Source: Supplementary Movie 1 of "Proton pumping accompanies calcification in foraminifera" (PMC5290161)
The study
The authors image pH in the seawater around living Ammonia sp., a benthic, non-symbiotic, perforate foraminifer that grows by adding chambers to its calcite shell. They film specimens during chamber formation at a range of ambient pH/pCO2, and some with a V-type H+ ATPase inhibitor.

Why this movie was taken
It is the basic recording of pH around one calcifying specimen; the caption mentions no inhibitor, and which specimen in the paper's table it shows is not stated. The pH dye HPTS (20 µM) is dissolved in the seawater; the ratio of its emission under two excitation bands is converted to calibrated pH and shown in false colour (bar at right: dark red 7.8, dark blue 6.9). The grey specimen is a differential interference contrast image laid on top. Single panel, wide-field inverted fluorescence microscope, about 23 °C. The caption gives one image every 2 min for 6 h (the methods say every 5 min); no clock is printed. Scale bar 100 µm.

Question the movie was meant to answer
Does the pH of the surrounding seawater change while a chamber is being built and, if so, where, when and by how much?

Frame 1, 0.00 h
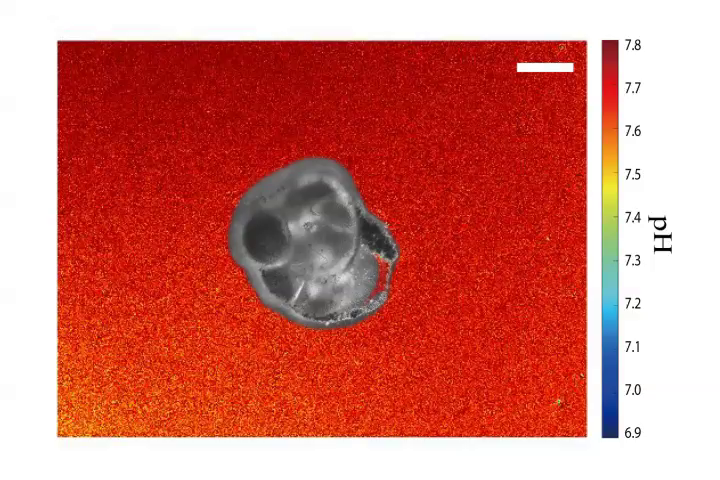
The system is a single-celled foraminifer, *Ammonia*, and the thin film of seawater it exchanges ions with. Its cytoplasm fills a coiled, perforate calcite shell, here about 300 µm across with several chambers visible. From other work, the cell grows by pushing a bulge of cytoplasm beyond the last chamber, fanning pseudopodia around it, laying down an organic template there and precipitating calcite on it (PMC12047421, PMC10284544). Calcite forms readily only where pH and carbonate are high, but turning bicarbonate into carbonate releases protons. The cell must dispose of these, and a V-type H+ ATPase is a candidate pump. HPTS in the seawater would report exported protons as a fall in external pH, although respired CO2 would lower it too.

At this point the cell shows no detectable proton release. The surrounding water reads about 7.6–7.75 right up to the shell, with no acidic halo. The lower values toward one far corner are not centred on the cell, so they are probably uneven illumination or background rather than cell activity. A pale lobe with a fuzzy, radially streaked margin bulges from the last chamber inside a thin, irregular outline. The lobe is probably the new chamber being shaped by a pseudopodial fan, and the outline its protective envelope. The specimen therefore appears to be before the onset of strong proton efflux, although one frame cannot establish its calcification stage.

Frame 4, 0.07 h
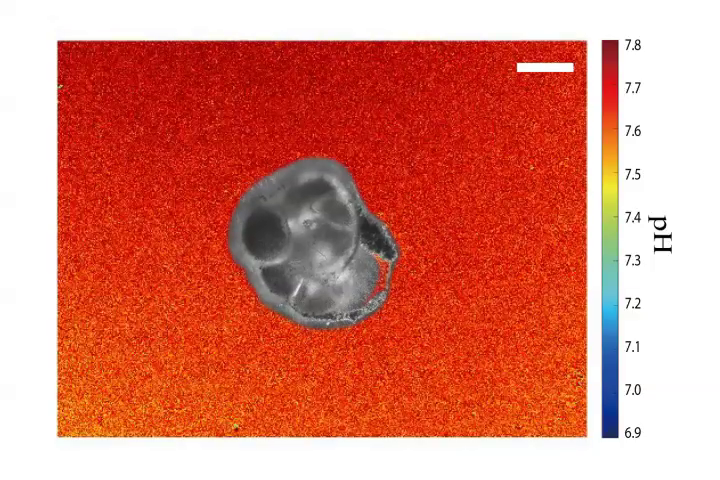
The cell still shows no localised proton release. Over these four minutes the seawater reads slightly more acidic, by a few hundredths of a pH unit at most. The drop spans the whole field, and the water against the shell and the presumed new chamber is no lower than water at a similar place along the background gradient.

Acid leaving the cell should give the lowest pH at its surface. Protons carried by bicarbonate and other buffers diffuse several hundred micrometres in a few minutes, so they could reach the edges of this field, but a gradient centred on the cell should remain while the source is active. Its absence makes a slow background shift more likely, such as CO2 exchange with the air or drift in the dye ratio. Weak, diffuse respiration or the first trace of efflux cannot be excluded. The lobe keeps its fuzzy, streaked margin inside the envelope, so the pseudopodia are probably still shaping it and no finished wall can be inferred.

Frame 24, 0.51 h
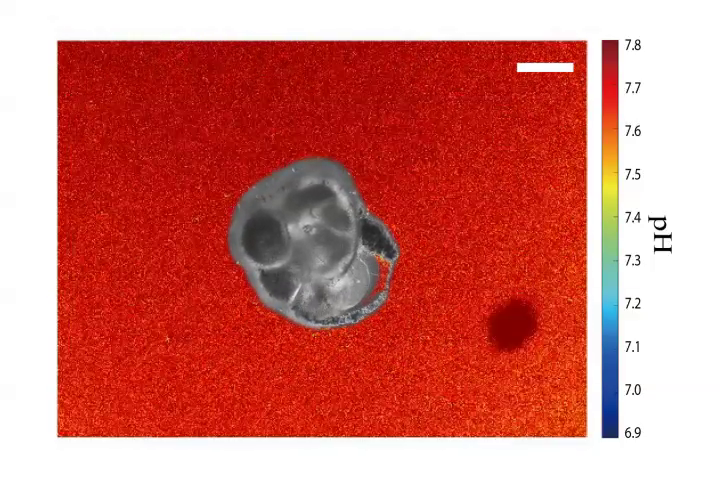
The cell is probably organising the wall of its new chamber, still without detectable proton release. The lobe's fuzzy, finely streaked margin gives way to a smooth, crisp arc, clearest from about 0.36 h, with a clear zone about 20 µm wide between it and the water-filled gap. In *Ammonia*, pseudopodia shape a cytoplasmic bulge and deposit an organic sheet before calcite forms on it (PMC10284544), so this arc may be that sheet or the earliest wall. A focus change could also sharpen it, but the arc then persists in one place.

The bulk water dips slightly until about 0.27 h and then recovers to about 7.65–7.75, and its lower-reading side shifts between far corners, which supports background drift over accumulating acid. A few lower pixels in the gap by the lobe are too sparse and edge-bound to show efflux. From about 0.47 h a sharp-edged, high-pH disc some 90 µm across sits well away from the cell and shifts position by 0.51 h. It has no connecting gradient, and a free patch of alkaline water that size would blur within a minute or so, so it is probably a separate drifting object that disturbs the ratio.

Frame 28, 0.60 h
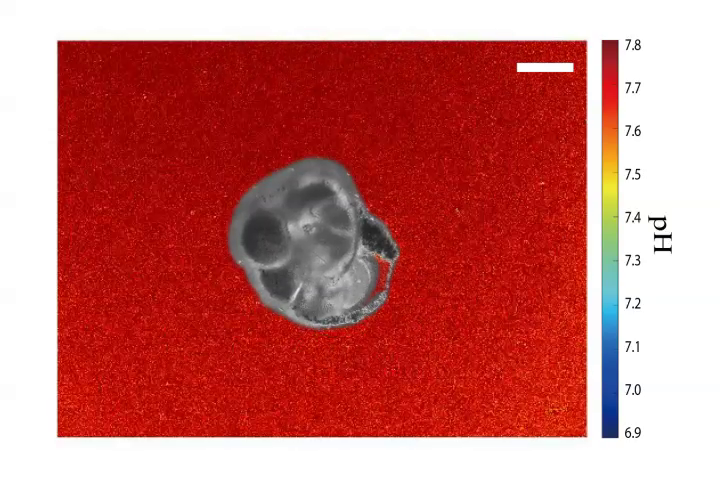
The cell still releases no detectable acid, and the bulk seawater drifts slightly the other way, rising by a few hundredths of a unit to about 7.7–7.75. The rise spans the field without a gradient centred on the shell, so it continues the background drift. The presumed chamber wall keeps its position and crisp curve, so an organic sheet may be in place or still maturing, but no thickening or calcite deposition can be claimed. The few lower-pH pixels at the inner corner of the gap persist without spreading, which fits an optical edge effect better than growing efflux, although a tiny trapped acidic pocket remains possible.

The high-pH disc shifts a little more and has left by 0.60 h, without any change in the water around the cell, which supports a passing object, of unknown identity, over local chemistry.

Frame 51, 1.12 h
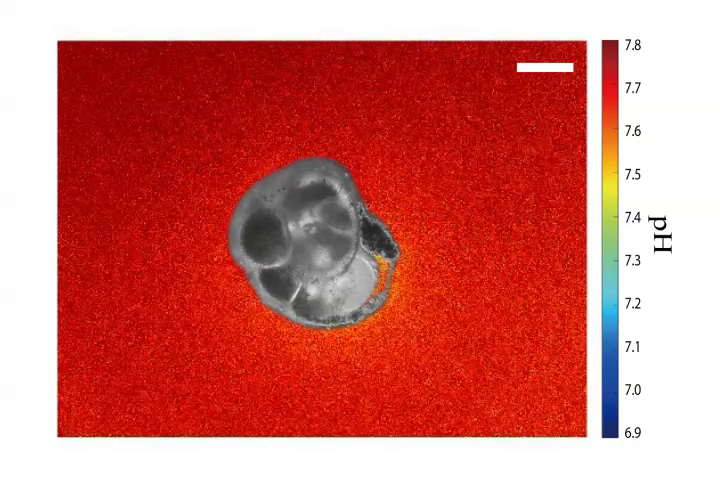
The cell inflates its new chamber and begins to release acid, most strongly around it. Between about 0.8 and 1.0 h the crisp arc moves outward by roughly 7–8 µm into the clear zone, then stops, while the lobe's mottled interior becomes paler and more uniform. Over the same minutes pH starts to fall along the lobe's flank, detectably from 0.80–0.85 h, and by 1.12 h it reads about 7.6 in the gap and 7.6–7.65 just outside the envelope, against 7.7 or above far away. Unlike the earlier drift, this gradient is centred on the cell and skewed toward the growing lobe. Acid crosses 100 µm in seconds, so the deepening halo implies a rising release rate, not just slow accumulation.

The onset comes about 25 minutes after the arc appeared. In *A. tepida*, the outside pH likewise starts to fall about 20 minutes after pseudopodia envelop the outlined chamber (PMC12047421). This fits protons exported to sustain calcification, possibly by the V-type H+ ATPase. A drop of only about 0.1 is, however, no larger than respiration alone can give, so at this stage its position and growth, rather than its size, point to the new chamber. The movie cannot identify the carrier.

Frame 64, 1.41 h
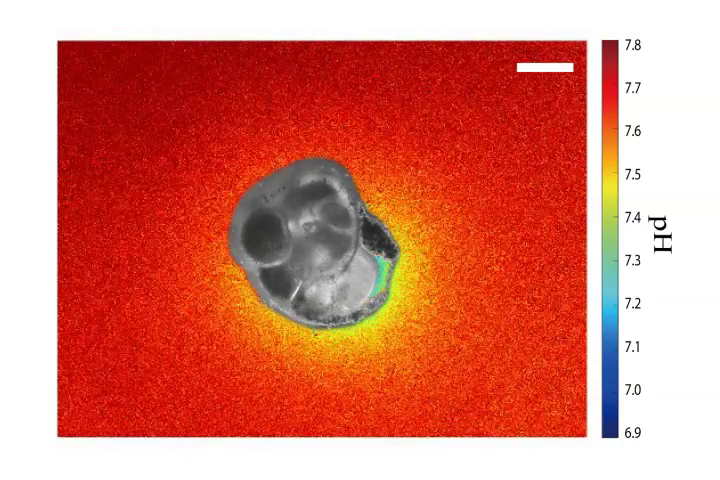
The cell is sharply raising its acid release, and the newly forming chamber is the dominant source. Water in the gap beside the lobe falls from about 7.6 to 7.3–7.35, roughly a doubling of proton concentration in 17 minutes, with most of the drop after 1.20 h. Just outside the envelope pH reaches about 7.45–7.5, and the halo spreads around the older shell while the farthest water stays near 7.7.

The chamber's bright margin no longer advances, so the burst follows the end of its inflation, as if the cell first sets the chamber's shape and then calcifies it. pH is lowest against the new chamber wall and rises across the envelope, so acid probably leaves through the wall, and the envelope may slow its escape. So local a fall, already 0.3–0.4 units in the gap, exceeds the roughly 0.1 units reported for respiration in other foraminifera (PMC12047421). Active proton export that keeps the calcification site alkaline fits better, although CO2 released locally could contribute. Calcite deposition is inferred from the acid rather than seen. Acid outside could also turn bicarbonate into CO2 that diffuses back as carbon supply, but that is a guess.

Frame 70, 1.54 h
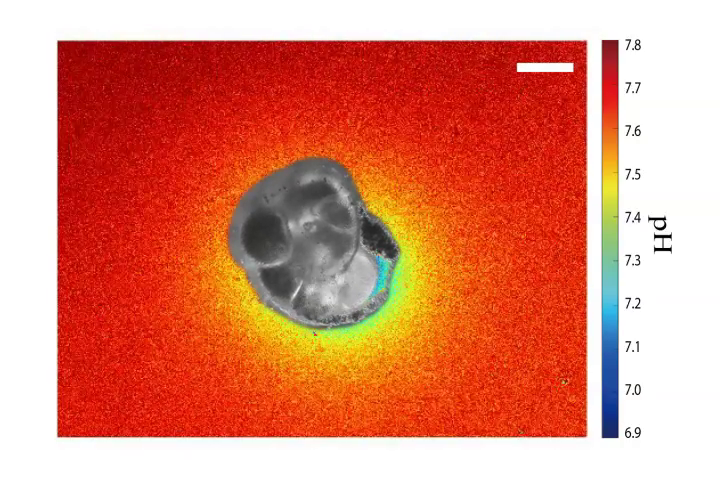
The cell continues to raise its acid release, more gradually than in the preceding burst, with the new chamber still the main source. Over these eight minutes, water in the gap falls from about 7.3–7.35 to 7.25, and just outside the envelope it drops from about 7.5 to 7.4. Because nearby water re-equilibrates by diffusion within a minute or so, this continued fall suggests release is still increasing. It is not a linear measure of flux, though, since seawater's carbonate buffering is weakest near pH 7.5.

The halo now also wraps the older chambers, where water at the shell falls to about 7.5–7.6, while the farthest water stays near 7.75. Acid diffusing around from the new chamber could explain this. However, *Ammonia* is known to add a calcite layer over its previous whorls with each new chamber (PMC6400897), so the older wall may export some protons too. The new chamber wall shows no clear change, so its thickening remains an inference.

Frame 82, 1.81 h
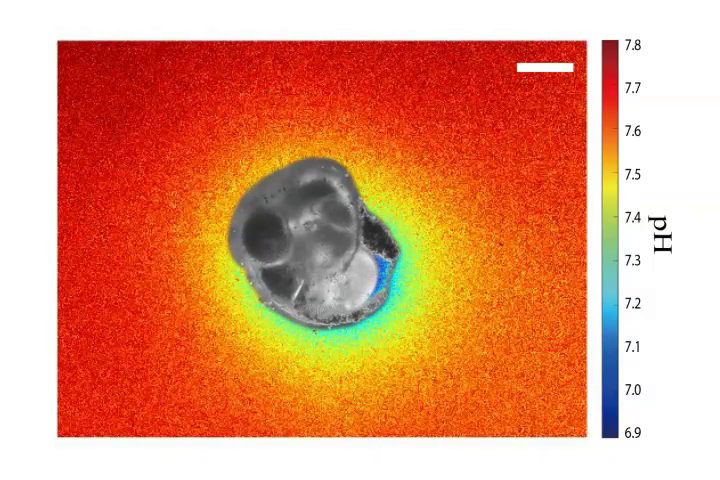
The cell pauses and then steps up its acid release again, still mainly through the new chamber. Until about 1.65 h the gap beside the chamber wall holds near pH 7.25 and the halo hardly grows, so release was roughly steady. From about 1.67 h the gap falls to about 7.1–7.15, water just outside the envelope reaches about 7.3, water at the older shell drops to about 7.4–7.55, and the reach of water below pH 7.5 beyond the new chamber doubles to about 60 µm. Because seawater buffers more strongly as pH falls below 7.5, this last drop takes more acid than an equal drop earlier.

The older shell's halo deepens in step and is weakest opposite the new chamber, so spreading from that chamber could explain most of it. At pH 7.1, CO2 in the gap would be roughly four times that at 7.7 if total inorganic carbon were unchanged, favouring CO2 diffusion back inward. The lobe's pale interior also spreads outward toward the gap, by up to about 6 µm on the flank near the shell–envelope junction. That may be wall material filling in behind the margin, or cytoplasm, so sustained calcification remains the likely driver but is not seen directly.

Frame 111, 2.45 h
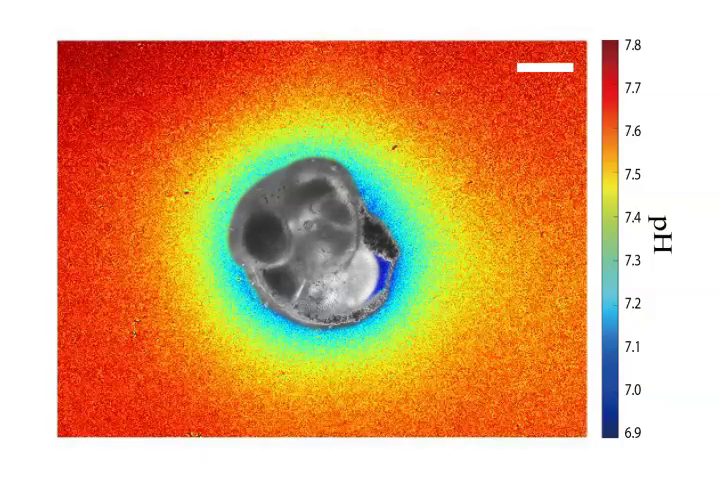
The cell keeps raising its acid release, and the older shell now probably contributes alongside the new chamber. The gap beside the new wall falls steadily from about pH 7.1–7.15 to 6.95–7.0, near the bottom of the scale, while water just outside the envelope drops from about 7.3 to 7.15–7.2. Water against the older shell falls more, from about 7.4–7.55 to 7.2–7.3, even opposite the new chamber, and a low patch near 7.1 forms where the older shell meets the envelope.

Diffusion from the new chamber alone should raise acidity most near that chamber. The evening-out therefore weakens my view that spreading explained most of the older shell's halo. From about 1.8–2.0 h, bright lines also appear within the rim of the older shell on one flank, parallel to its surface where the rim had been plain grey, and they then persist. They may mark a new organic lining or calcite layer, which would fit proton export as calcite is laid over the existing shell, although a focus shift could also reveal an older boundary. Weaker buffering near pH 7.5 exaggerates the far-side drop, the concave junction may trap acid, and rising respiration could contribute a little.

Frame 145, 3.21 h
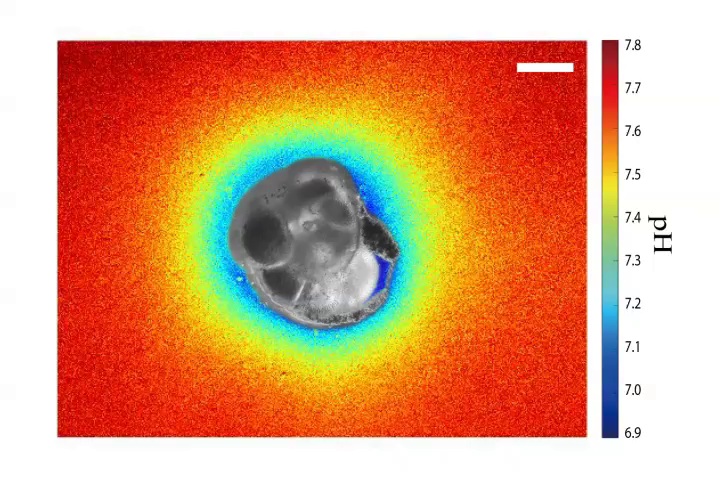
The cell now spreads its acid release more evenly, with the older shell catching up while output from the new chamber appears to level off. Water against the older shell opposite the new chamber falls gradually from about pH 7.3 to 7.2, whereas the gap stays at 6.95–7.0 and water just outside the envelope changes little. The halo becomes nearly concentric, partly because water below pH 7.5 draws in from about 110 to 75 µm beyond the new chamber, and the low patch at the shell–envelope junction deepens slightly to about 7.05.

Distant water beyond the new chamber meanwhile rises by a few hundredths, which may account for that drawing-in, and general acid build-up cannot explain the far-side fall. Nor can weak buffering near pH 7.5, since buffering is stronger here. This strengthens the case for export through the older wall as calcite is layered over it, and the bright lines in its rim persist, although respired CO2 leaving through the whole shell would add to it. At the new chamber, the grey rim between the gap and the brightest interior band widens from about 10 to 12 µm, which probably reflects the wall thickening inward, though the optical edge is not the wall itself.

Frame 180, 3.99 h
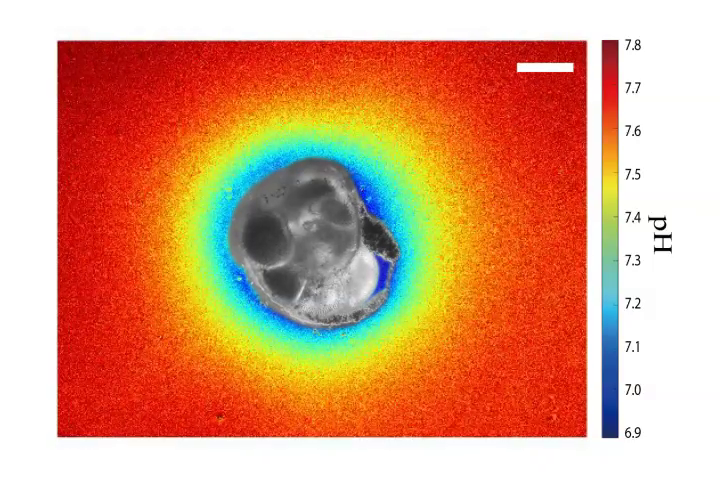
The cell has settled into nearly steady acid release, and the older shell's output has stopped rising. Water against the older shell opposite the new chamber stays near pH 7.15–7.2, the gap remains mostly at 6.95–7.0, and the halo keeps its nearly concentric shape. It widens slightly around 3.35 h and then tightens again, so that brief swell is not a lasting increase. Acid from a source this size disperses within minutes, so a halo held for about 45 minutes must be continually replenished.

The farthest water rises by a few hundredths, to about 7.7–7.75, so acid is not building up across this field, although background drift may contribute. A steady balance between export and diffusion would fit sustained calcite deposition, probably with proton export near its maximum, but steady respired CO2 could add to it. Part of the gap's margin next to the new wall reads slightly higher, too little and too close to the specimen's edge to show declining efflux. Neither wall visibly thickens.

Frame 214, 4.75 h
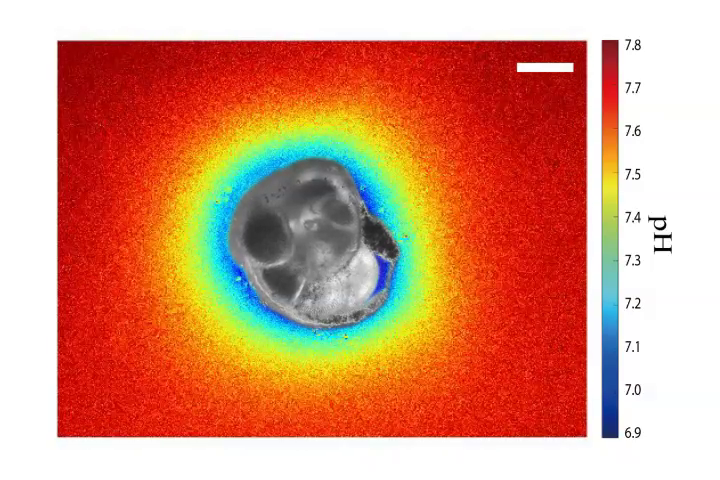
The cell holds strong acid release for another 45 minutes, with some easing on the new-chamber side. The gap beside the new wall stays at about pH 6.95–7.0 and water against the older shell opposite at 7.15–7.2. Outside the envelope, however, pH creeps up from about 7.2 to nearly 7.25, and water below 7.5 draws in, unevenly and with small reversals, from about 80 to 70 µm beyond the new chamber and from over 110 to about 85 µm off the shell–envelope junction. The halo is unchanged or slightly wider around the older shell. Distant water on the new-chamber side rises to about 7.75.

A real fall in the new chamber's output should raise pH in the gap too, unless the envelope traps acid there. A tilt in background pH or slow water movement is therefore at least as likely. Strong release has now lasted over three hours, which fits prolonged calcite deposition better than a brief burst during chamber shaping. If a V-type H+ ATPase drives it, pumping would consume ATP continuously, so some respired CO2 probably accompanies the exported protons. The grey rim of the new chamber is marginally wider, too little to show thickening within this interval.

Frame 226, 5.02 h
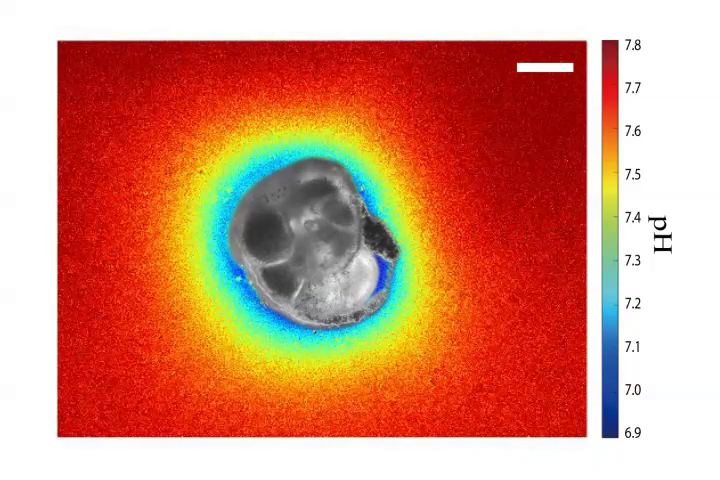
The water around the new chamber becomes less acidic, inside the envelope as well as outside, while the older shell's halo holds. From about 4.84 h the halo on the flank carrying the new chamber and envelope contracts, its pH 7.5 limit drawing in from about 75 to 50 µm by 5.02 h. Water just outside the envelope rises to nearly 7.3, the low patch at the shell–envelope junction from about 7.1 to 7.15–7.2, and distant water on that side to about 7.75–7.8.

The gap beside the new wall rises too, from about 7.0 to 7.05, the first clear recovery there since acid release began. It remains the most acidic water in view, so the new chamber is still releasing acid, but probably less than before. The halo around the opposite flank keeps its width, arguing against a general drop in calcification or respiration. Gentle water movement from the new-chamber side could also thin the acidic layer and, by freshening the water outside the envelope, lift pH in the gap by a similar amount. A local easing of export and such a flow cannot be separated yet. Neither wall visibly changes in this short interval.

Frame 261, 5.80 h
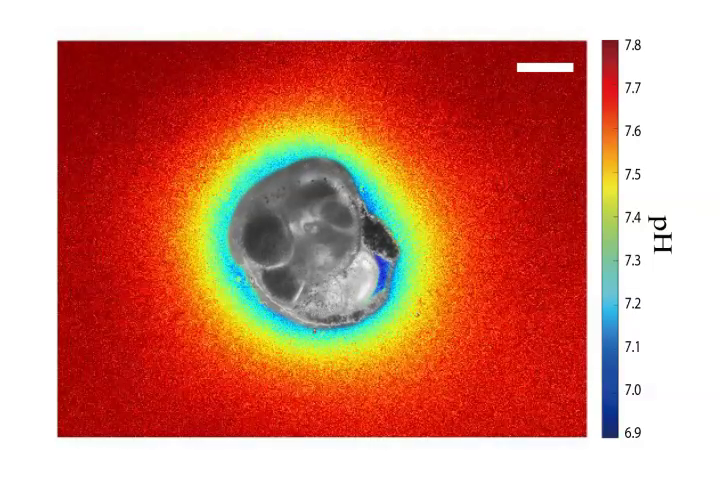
The cell is probably winding its acid release down, now around the older shell as well as the new chamber. Beside the new chamber the weaker halo persists: its pH 7.5 limit stays near 50–55 µm, water just outside the envelope at 7.25–7.3 and the gap near 7.05, with only the shell–envelope junction recovering in part around 5.15 h. A passing disturbance should have faded, so this favours reduced export there, although a lasting slow flow remains possible.

Water against the older shell opposite the new chamber meanwhile rises from about pH 7.15–7.2 to 7.25, and the halo there draws in from about 75–80 to 60 µm, mainly after 5.29 h and with a small reversal near 5.53 h. The halo ends nearly concentric because the older side shrinks to match the newer one. Distant water also rises by a few hundredths, so upward background drift contributes, but the larger rise near the shell, where buffering is stronger, favours weaker release. Slower calcite deposition at both walls would fit, as would lower respiration. The new chamber's margin now shows a smooth grey rim, with the brightest band about 15 µm inside the gap's edge. This probably reflects a thickened wall, though focus may exaggerate it.

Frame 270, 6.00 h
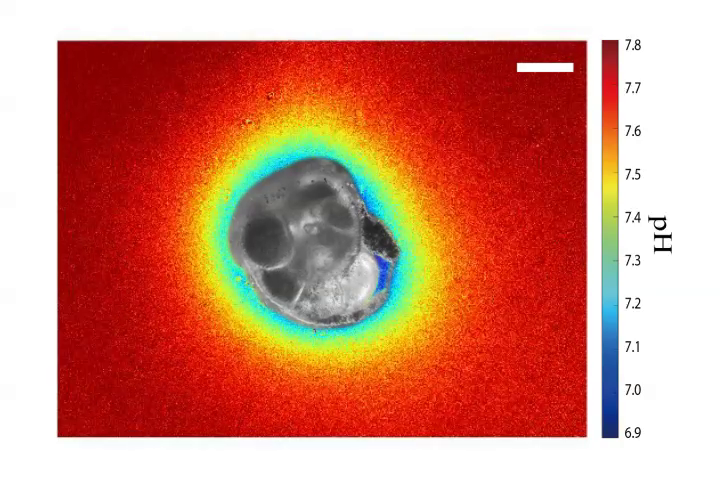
The cell is still releasing acid as the recording ends, but with further easing around the older shell. Water there reads about pH 7.3 and water below pH 7.5 now reaches only about 50 µm, down from about 60, although the halo shifts and partly recovers along the way. The gap beside the new wall stays near 7.05, still the most acidic water in view, so the new chamber shows no further drop in output, though the envelope may hold acid back.

Around 5.87 h the halo stretches briefly to one side of the older shell, then regains its shape, which fits passing water movement better than a burst of export. Small particles that change position between frames agree with this, unless they are motile organisms.

The halo has lasted about five hours. In *A. tepida*, chamber formation takes about 5.7 hours, after which pH around the cell returns to ambient (PMC12047421), so this cell is probably near the end of calcification but has not finished. The new chamber keeps its broad grey rim without resolvable change, and the movie alone cannot separate pumped protons from respired CO2, although so deep a halo is well beyond what respiration usually gives.

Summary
*Ammonia* builds a chamber by shaping an organic template with its cytoplasm and precipitating calcite on it. Turning bicarbonate into carbonate frees protons, which the cell must export to keep the calcification site alkaline. At first the cell released no detectable acid, while the lobe of the new chamber gained a crisp margin (about 0.36–0.51 h), probably its organic sheet or earliest wall. Between about 0.8 and 1.0 h this margin moved outward by 7–8 µm as the chamber inflated, and acid release began beside it at 0.80–0.85 h. Release rose steeply from 1.20 h, once inflation had stopped. By 1.81 h the gap between new wall and envelope was near pH 7.1. Bright lines appeared in one flank of the older shell's rim from about 1.8–2.0 h, and by 3.21 h the older shell's halo had caught up, making the whole nearly concentric. Release then stayed strong, easing on the new-chamber side from about 4.8 h, where the gap rose from about 7.0 to 7.05 and did not fall back, and around the older shell from about 5.3 h. The new chamber's rim appeared to widen after 2.45 h, probably as its wall thickened. Sustained proton export fits best, but calcite itself was not identified.

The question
Yes: seawater pH falls strongly around the cell while it appears to build a chamber. The 0.00 h frame shows no halo; 1.12 h shows acid beside the new chamber, 1.81 h a skewed halo, and 4.75 h a nearly concentric one. From about 7.7, pH falls by roughly 0.75 in the gap (a five- to sixfold rise in protons) and by 0.55–0.6 just outside the envelope and at the older shell. Water below about 7.5 reaches some 75–115 µm out at its widest. At 6.00 h it reaches about 50–60 µm. Respiration in other foraminifera lowers pH by only about 0.1 (PMC12047421), so it is unlikely to be the main cause. The movie answers where, when and how much clearly for this specimen, except for the end of the event. It does not identify the proton carrier or show generality.

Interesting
1. The older shell's acidity kept rising (1.81–3.21 h) after the gap had nearly levelled off, and it also eased later (from about 5.3 h against 4.8 h). *Ammonia* adds calcite over previous whorls with each chamber (PMC6400897), so the old wall may be layered on a delayed schedule, and the lines in its rim may be that layer. Moderately sure of the delay, less of the cause, since slow water movement could shape the late easing; calcein pulses with pH imaging could time deposition at each wall.

2. The gap stayed more acidic than water just outside the envelope. The envelope may slow acid escape and enrich CO2 for diffusion back inward. Fairly sure of the difference, unsure of any function, and the edge of the specimen may bias readings. Microsensors or dye-diffusion measurements, then gently opening the envelope, would test it.

3. Acid appeared about 25 minutes after the lobe's margin sharpened, just as the chamber inflated, and surged only after inflation stopped. The cell may fix the chamber's size before calcifying it fully. Fairly sure of the order, unsure of any causal link, since it rests on one specimen; polarised-light birefringence alongside pH imaging would show when crystals form.

